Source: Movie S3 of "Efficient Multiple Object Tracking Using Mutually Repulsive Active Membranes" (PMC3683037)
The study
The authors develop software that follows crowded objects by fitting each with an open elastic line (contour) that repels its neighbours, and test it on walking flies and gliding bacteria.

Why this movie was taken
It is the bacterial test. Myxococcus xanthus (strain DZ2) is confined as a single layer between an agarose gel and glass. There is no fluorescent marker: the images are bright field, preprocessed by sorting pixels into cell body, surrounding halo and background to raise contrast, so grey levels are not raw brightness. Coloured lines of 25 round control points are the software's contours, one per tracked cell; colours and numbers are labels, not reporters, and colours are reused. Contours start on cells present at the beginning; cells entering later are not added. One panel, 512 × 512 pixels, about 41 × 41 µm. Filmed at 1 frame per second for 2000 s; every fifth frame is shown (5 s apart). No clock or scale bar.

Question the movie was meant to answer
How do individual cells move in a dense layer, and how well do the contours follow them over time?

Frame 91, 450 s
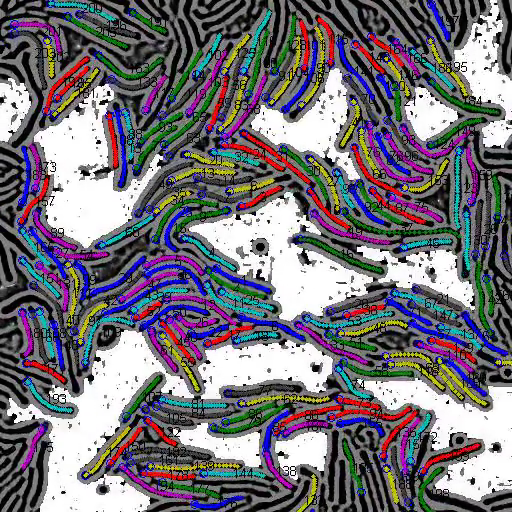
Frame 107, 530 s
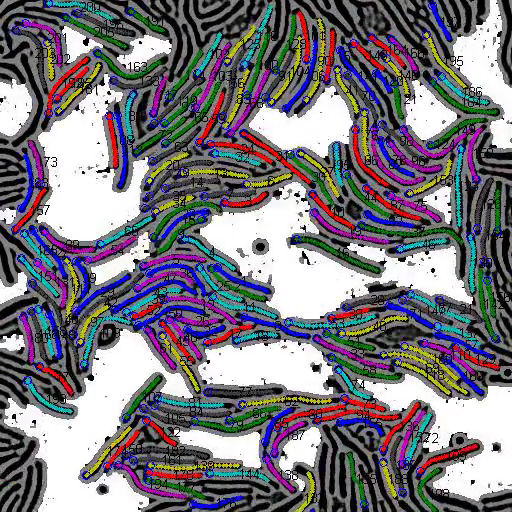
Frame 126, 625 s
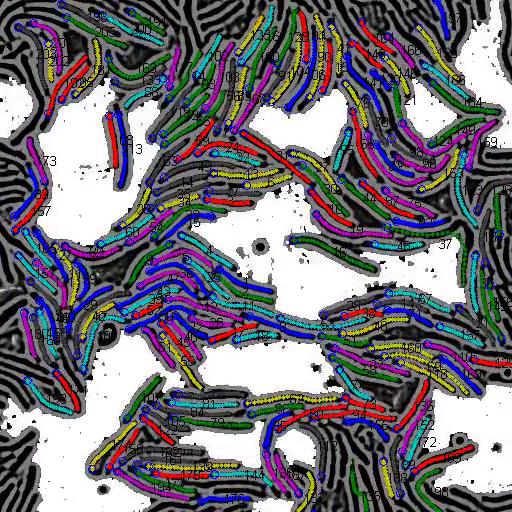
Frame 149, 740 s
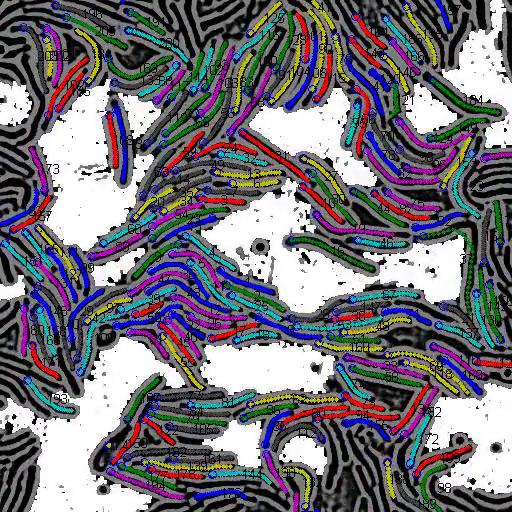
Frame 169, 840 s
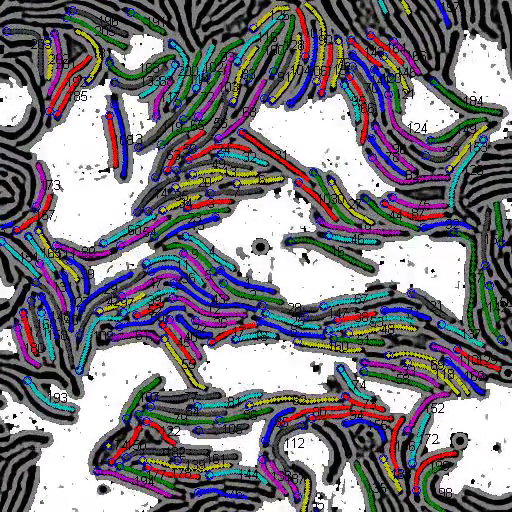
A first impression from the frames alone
One rod balloons from a single pole within about 5 s, then the rest of the body rounds up over minutes. Seen: 174 keeps an even width to about 560 s. By 565 s its free pole is much wider and paler, and by 740 s the whole cell is a pale oval about 2 µm across, while its neighbours keep gliding. Known: the rod shape depends on an intact peptidoglycan wall. Inference: a fast polar onset followed by slow spread fits a local wall breach better than a gradual whole-cell stress. The free pole was not squeezed between cells, so a polar weak point, gel pressure or a toxin delivered earlier are all possible. Its elastic contour then shrinks to a point, so contour collapse could serve as an automatic flag for such events.

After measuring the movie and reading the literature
One gliding bacterium balloons from its free tip
One motionless rod-shaped soil bacterium suddenly swelled at its free tip within about 5 to 10 seconds, and widening then crept along the rod over about two and a half minutes, leaving a flat pale sac; this looks like known cell-wall failure, although the cause was not tested.

What cannot be tested comes first: there is one event in one field (1 of about 205 tracked cells), with no wall label, dye, replicate or supplied 1 s frames. The cause and mechanism are therefore inferred.

The event is real. In the raw movie, cell 174 is a dark, even rod projecting from a raft and nearly still since about 100 s. At 560 s its free tip is slightly thicker; at 565 s it is a ring-edged bulb, the largest change at that spot in the whole movie. A nearby speck stays unchanged, and no second cell meets the pole, so focus or folding is very unlikely.

Shape loss then creeps along the rod. The free outer edge, which no neighbour touches, moves outward at 2.1 µm by 565 s, at 4.2 µm by 615 s and at 5.6 µm by 720 s, about 1.4 µm per minute. The front is graded, darkness readings are partly out of order, and the fixed end is hidden by neighbours. The product is a flat sac of about 5-7 µm², bent into angles by neighbours and still there at 1995 s. "Rounds up" is loose: it flattens.

One measurement cuts against the first reader's purely local story. The still-narrow far body pales to 0.73-0.79 of its darkness within 20 s, a loss reached by only 5 of 330 static patches on other cells. So something cell-wide, perhaps leakage, happened at the start, while widening travelled slowly.

The best explanation for this cell is wall failure at the free pole followed by progressive wall loss (about 70%). Whole-cell death that shows first at the least confined end remains a serious rival (about 23%). Toxin, phage, self-enzymes, gel pressure and light cannot be separated. Contour collapse is a late flag (95-145 s) of untested specificity.

About five other pale bodies exist in the field, but their origins were not seen, and a coarse screen found no second onset. S4 is the same field, not a repeat.

The text read and all bacterial figures, 4, 5 and 6, do not report it. The nearest opened work is drug-treated E. coli, which bulges in seconds and swells over minutes; untreated P. aeruginosa rounds in seconds and explodes; a kin toxin rounds and lyses M. xanthus. What remains new is the timing and pole-first order of one non-explosive event in M. xanthus: a new case of a known kind, of modest interest.

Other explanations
1. Whole-cell osmotic, toxic or membrane death, with the free pole only the first part to show it: about 23%. For: paling of the whole body within 20 s. Against: the free edge at 4.6 µm and beyond does not move for over a minute after the tip swells.
2. Refocus, fold or overlying cell: about 2%. Against: the fixed speck is unchanged, 330 static tiles have median 0.957, and no second cell meets the pole in the raw frames at 5 s spacing.
3. Programmed rod-to-sphere sporulation: about 3%. Against: pale, flat, enlarged product and an onset of seconds.
4. Phage, self-enzymes, kin toxin, gel pressure, light: triggers that fit either main explanation; not separable here. Neighbour 150 lay alongside and a pale body lay close by, so earlier contact is not excluded; 150 itself did not balloon.

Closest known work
Nearest: PMC8372035 (opened, passages): beta-lactam-treated E. coli bulge in seconds and swell over minutes, modelled as a growing wall defect. Same: fast local start and slow growth. Differs: drug, species, explosive end.
PMC4834629 (opened, passages): untreated P. aeruginosa interstitial biofilms; rod to round in under 5-10 s, 86% of round cells last under 60 s, long-lasting ones are deformed by neighbours. Same: undrugged surface layer and malleable sac. Differs: rapid whole-cell rounding and explosion.
PMC5562445 (opened, passages): M. xanthus SitA3 toxin rounds and lyses targets by 24 h. Same species and end; no onset dynamics in the passages read.
PMC13739271 (opened, passages): M. xanthus wall degradation in sporulation; induced, hours.
PMC11754464 (opened, passages): M. xanthus layers on gel; no such death in the passages returned.
PMC10602287, PMC4401780, PMC8144978: search hits only, not opened.
LEFT AS NEW: only the timing and pole-first order of one non-explosive event in M. xanthus with no drug mentioned.

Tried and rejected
Preprocessing artefact: rejected, raw S4 shows it. Brightness steps as the cause of the appearance: rejected, since measures are background-subtracted and the steps recur without an event; a link between light and damage is untested. The first front estimate from darkness had out-of-order points, so it was replaced by the free-edge measure. The one-cell paling control (6%) was replaced by 330 static tiles. Contour collapse as a flag: late by 95-145 s; on four whole frames no other bare-point contour was noticed, but this was not counted, so specificity is untested. Second onset: none in a coarse screen, so rarity is not established. Checks failed on a missing module and were rerun.

